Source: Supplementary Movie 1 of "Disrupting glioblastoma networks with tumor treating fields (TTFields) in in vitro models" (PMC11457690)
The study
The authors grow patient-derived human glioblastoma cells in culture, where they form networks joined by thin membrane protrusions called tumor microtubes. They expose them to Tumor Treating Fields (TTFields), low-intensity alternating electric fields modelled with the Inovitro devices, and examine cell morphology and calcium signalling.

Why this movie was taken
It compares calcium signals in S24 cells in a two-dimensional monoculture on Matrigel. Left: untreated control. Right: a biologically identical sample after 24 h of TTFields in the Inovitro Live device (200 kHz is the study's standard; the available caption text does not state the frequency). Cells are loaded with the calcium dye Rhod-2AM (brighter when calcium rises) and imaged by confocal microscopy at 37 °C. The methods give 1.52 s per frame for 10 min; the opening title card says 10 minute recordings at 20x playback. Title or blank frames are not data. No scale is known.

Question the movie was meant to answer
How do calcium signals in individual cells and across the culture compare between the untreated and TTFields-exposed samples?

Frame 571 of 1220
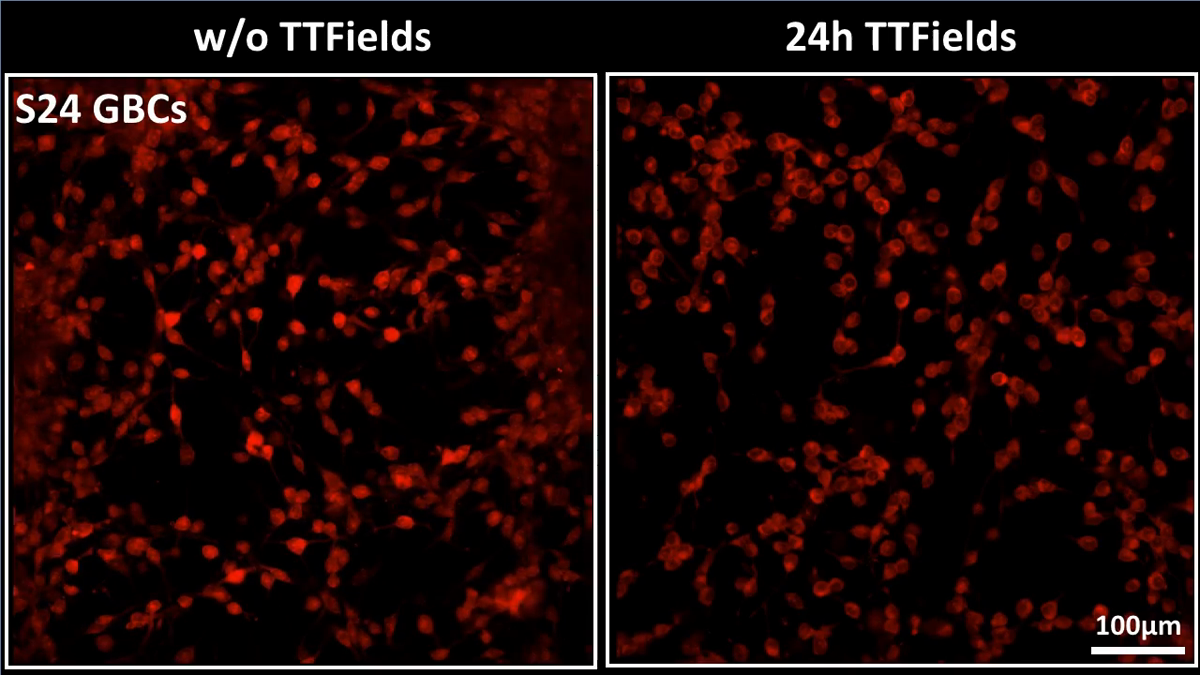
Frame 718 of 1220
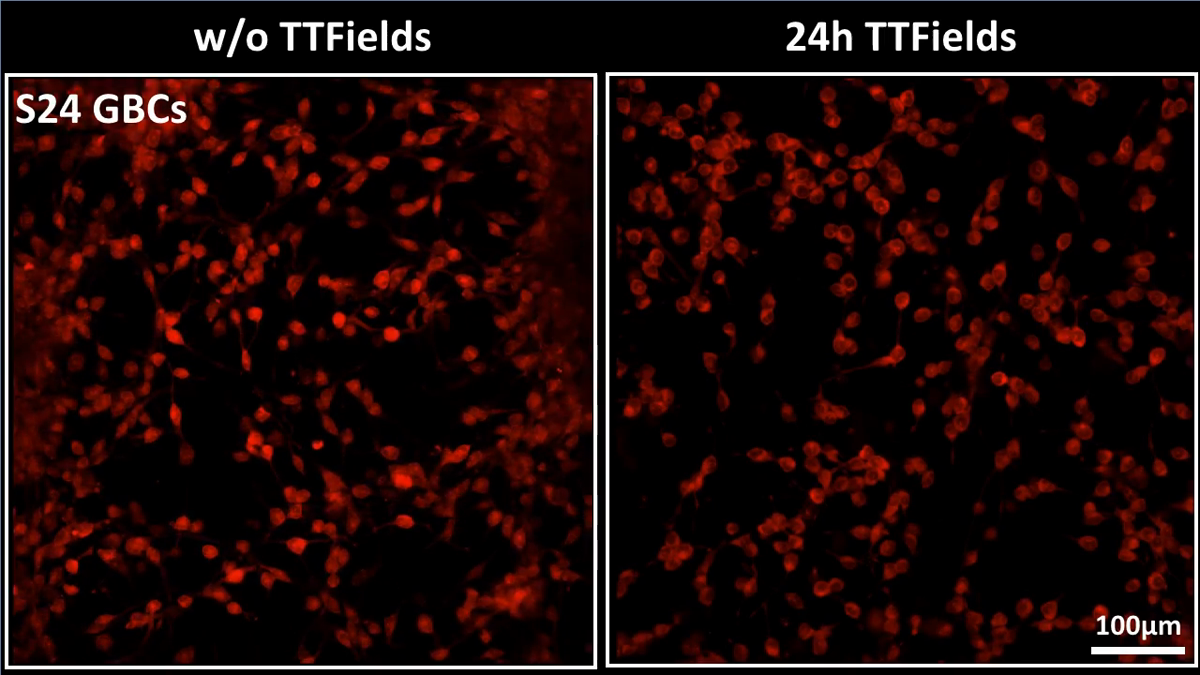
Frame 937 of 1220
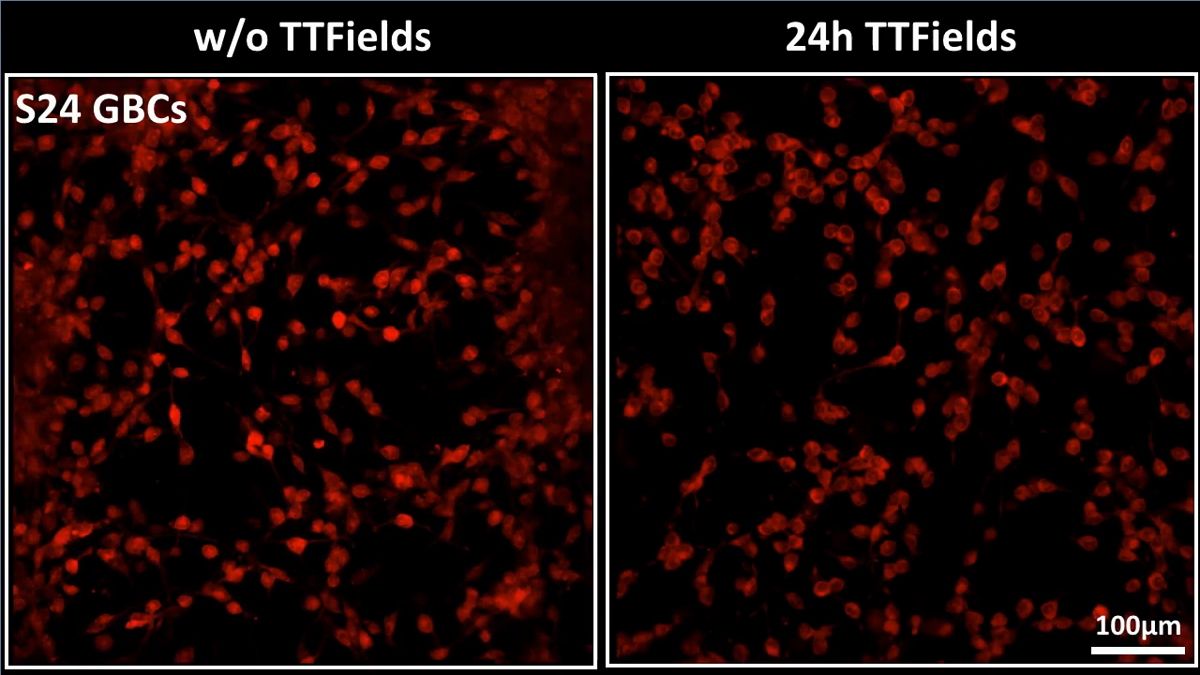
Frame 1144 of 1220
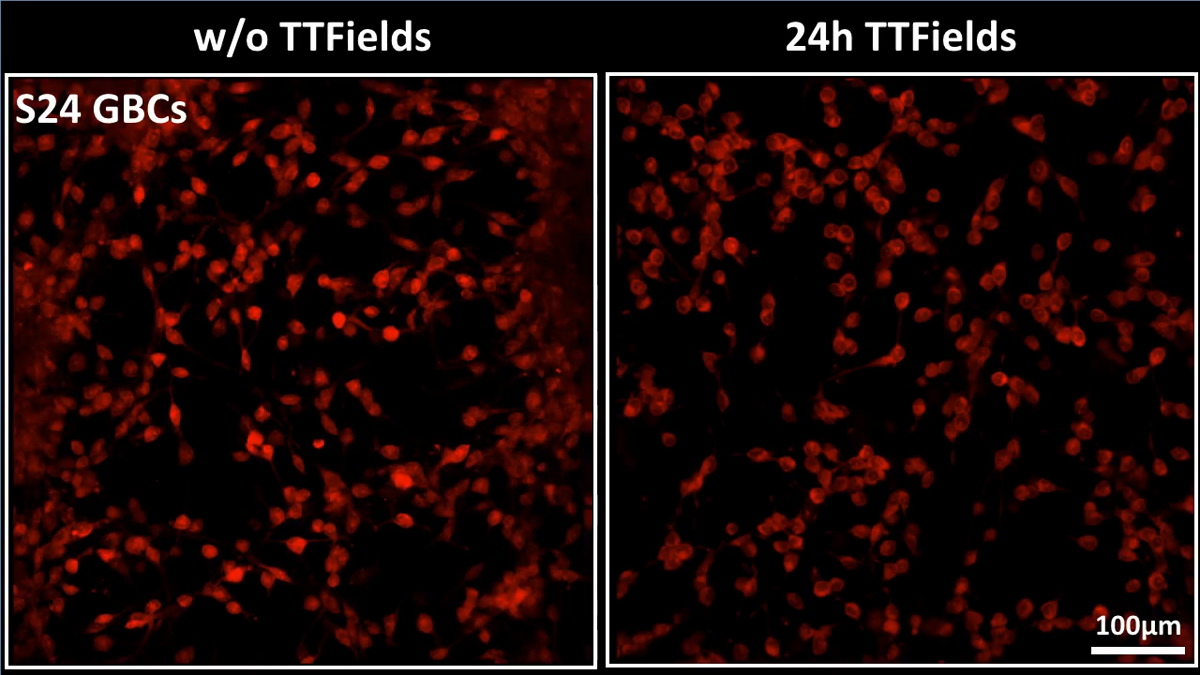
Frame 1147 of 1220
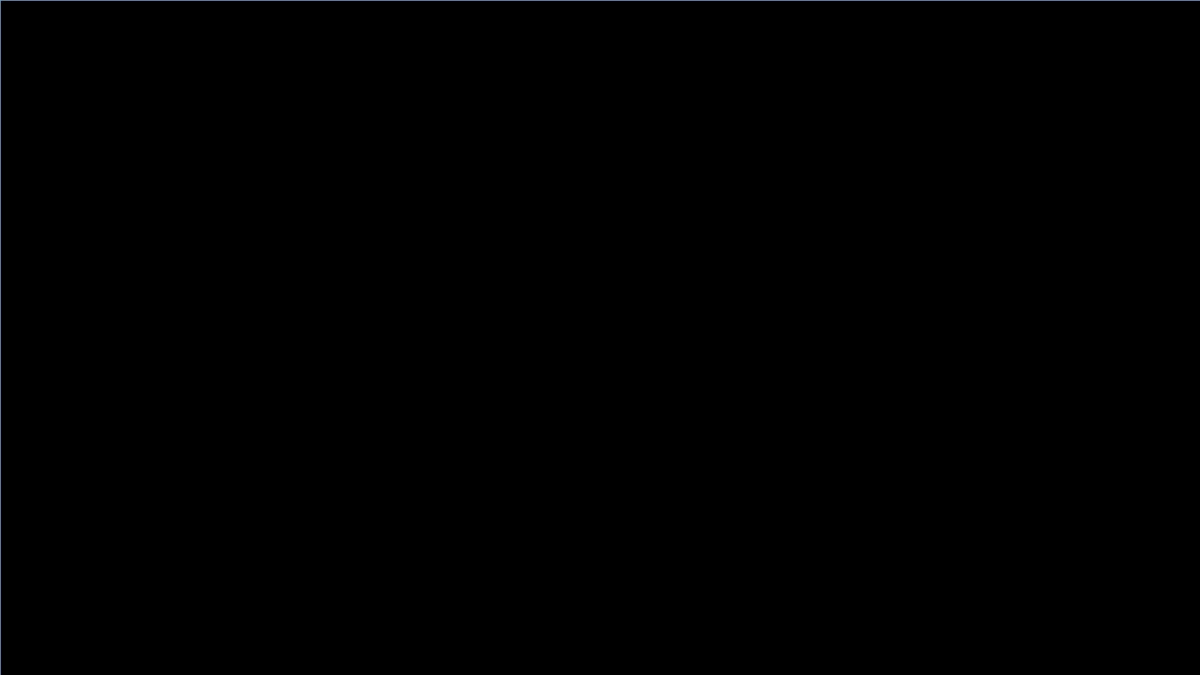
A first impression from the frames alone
A control cell or cell fragment switches to a compact, intensely bright state and never recovers. A small, sharp-edged, kidney-shaped body is bright at frame 688. It remains so in every later sampled frame (718 to 1081, and in the held image), but was not conspicuous at 655 or earlier. It is smaller and more condensed than neighbouring cell bodies and shows no recovery for over four minutes, unlike the roughly 9 s transients and the half-minute plateaus. This fits irreversible calcium overload with shrinkage, as in a dying or rupturing cell, or a cell rounding up. It appears shortly after the lower-patch group event (frames 625 to 665) and before the upper-margin burst (733). A dying cell can release ATP, so such losses are a candidate trigger for local group firing, but this link is a guess and the visible brightening follows the first event. If real, it also means that steady brightness in the control can report cell death.

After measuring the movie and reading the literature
Bright 'dying cell' is a body drifting in
The one bright spot that looked like a control tumour cell switching on and dying is a small fluorescent body that moves about 19 micrometres sideways, sharpens as it comes, and stops where nothing was visible before.

Tests missing first: there is no z-stack, death stain, brightfield or raw intensity, so what this body is, and whether it is alive, cannot be tested. Everything below concerns one body in one control recording.

The first reader, working from stills about 33 frames apart, saw a compact bright body at frame 688 that was missing at 655 and never faded, and read it as a resident cell dying of calcium overload. The body and its persistence are real. The switch in place is not. At 664 it is a faint, wide smudge 18 px left of its final place. Over 11 decoded frames (about 22 s at an assumed 30 frames/s) it moves right while its fitted width falls from 13.6 to 7.6 px and its amplitude rises from 12 to 279; it stops by about 736. The path is about 19 um, while the panel drifts under one pixel and keeps its sharpness.

Two site readings decide it. The landing site is at display zero in every decoded frame from 169 to 661, and the entry site brightens and then empties. The signal travelled. Display zero does not exclude an undyed object, but that would not explain the travel. Entry from above or below the focal slice is inferred from the sharpening; the sideways movement is measured. The summed signal also grows, so some true brightening on the way remains possible.

One set of measurements favours another origin. The tip of a thin process near the entry point rises from 10.7 to 15.6 by 661, slightly before the body can be fitted, peaks at 21.2 and falls to 7.3. A neighbouring blurred cell flares at the same moment and the body's halo overlaps, so I leave about 8% for a fragment shed from that process.

A link to group firing is not supported. Activity nearest the body falls on arrival; the ring at 60-110 px briefly reaches 10.56%, its highest 60-frame window of 15, but once only.

The strict arrival detector found 1 site in Movie 1, 1 in Movie 2 and 0 in Movie 3. The Movie 2 site is a round body already in view that drifts slowly, so arrival repeats in 0 of 2 other movies.

Source figures with calcium recordings (Figs 3, 4 and Supplementary file 4) and the death assay (Supplementary file 3) do not mark this object. Movement of unattached glioma cells during calcium imaging is a recognised problem (PMC5541742). This one steady object should not be read as a calcium signal or as a death in the network.

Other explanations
1. Resident cell dying by calcium overload and shrinking: <2%. For: small, bright, persistent. Against: nothing visible there before, no larger outline that shrinks, and the object travels. A cell dying elsewhere and then moving in is not tested: no PI, annexin or brightfield.
2. Fragment shed from a thin process ending near (297, 449): about 8%. For: the blur first appears about 5 px from the tip; the tip rises 10.7 -> 13.2 at 655 and 15.6 at 661, before the body can be fitted, peaks at 21.2 at 667-670, then falls to 7.3; the shaft at (293, 441) rises 14 -> 21 at 673-679. Against: an out-of-focus neighbour at (277, 445) flares at 655-661 (34 -> 48), the first tip rise coincides with it, and compression blocks and the body's own halo add to it; tip level before and after is within the long-run 8-10; the body is dimmest and broadest nearest the tip.
3. Focus or stage shift: <1%. Sharpness and position are stable.
4. Splice or compression jump: <1%. Gradual over more than 10 decoded frames; the periodic difference spikes fall at 466, 766 and 1066.
5. The body triggers neighbours (ATP): not supported, n=1. Active share at 15-60 px was 5.15% (604-664), 2.31% (664-700), 2.87% (700-760). Going the other way, the 60-110 px ring rose 4.91 -> 10.56 -> 4.10%. The 60-frame value covering it (9.32%) is the highest of 15 windows for that ring; the next is 7.99% before arrival. One unreplicated window cannot establish or exclude a link.

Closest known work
PMC5541742 (opened), nearest: calcium imaging of adherent and floating GL261 glioma cells; says that unattached cells move during imaging and need immobilising. Same: unattached material moving in glioma calcium recordings. Differs: mouse line, fura-2, movement caused by adding drugs.
PMC11457690 (source, opened): same recording, object not mentioned in passages read.
PMC5640625 (not opened, abstract): astrocyte calcium waves by gap junctions and ATP; bears only on the trigger idea.
Left as new: nothing beyond a note about this one recording.

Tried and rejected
Tracking 161 ordinary transients as a negative control failed to separate cleanly: neighbours contaminated it (median shift 4.1 px, 95th percentile 13.5), so movement of the fitted centre alone is not specific; I rely on the entry site emptying while the landing site fills. Fits before 664 are noise or a neighbour's flicker. The first step script gave no output; a looser one listed 22, 110 and 6 sites in Movies 1-3, most not viewed; the stricter detector replaced it. Second Movie 1 hit: a speck already visible at 301 that shifts a few px. Movie 2 hits viewed: moving or swelling bodies already in view, transients in place, and one small spot that brightened in place and stays ambiguous.
Tests that cannot be run: PI, annexin, brightfield, z-stack, raw intensities.

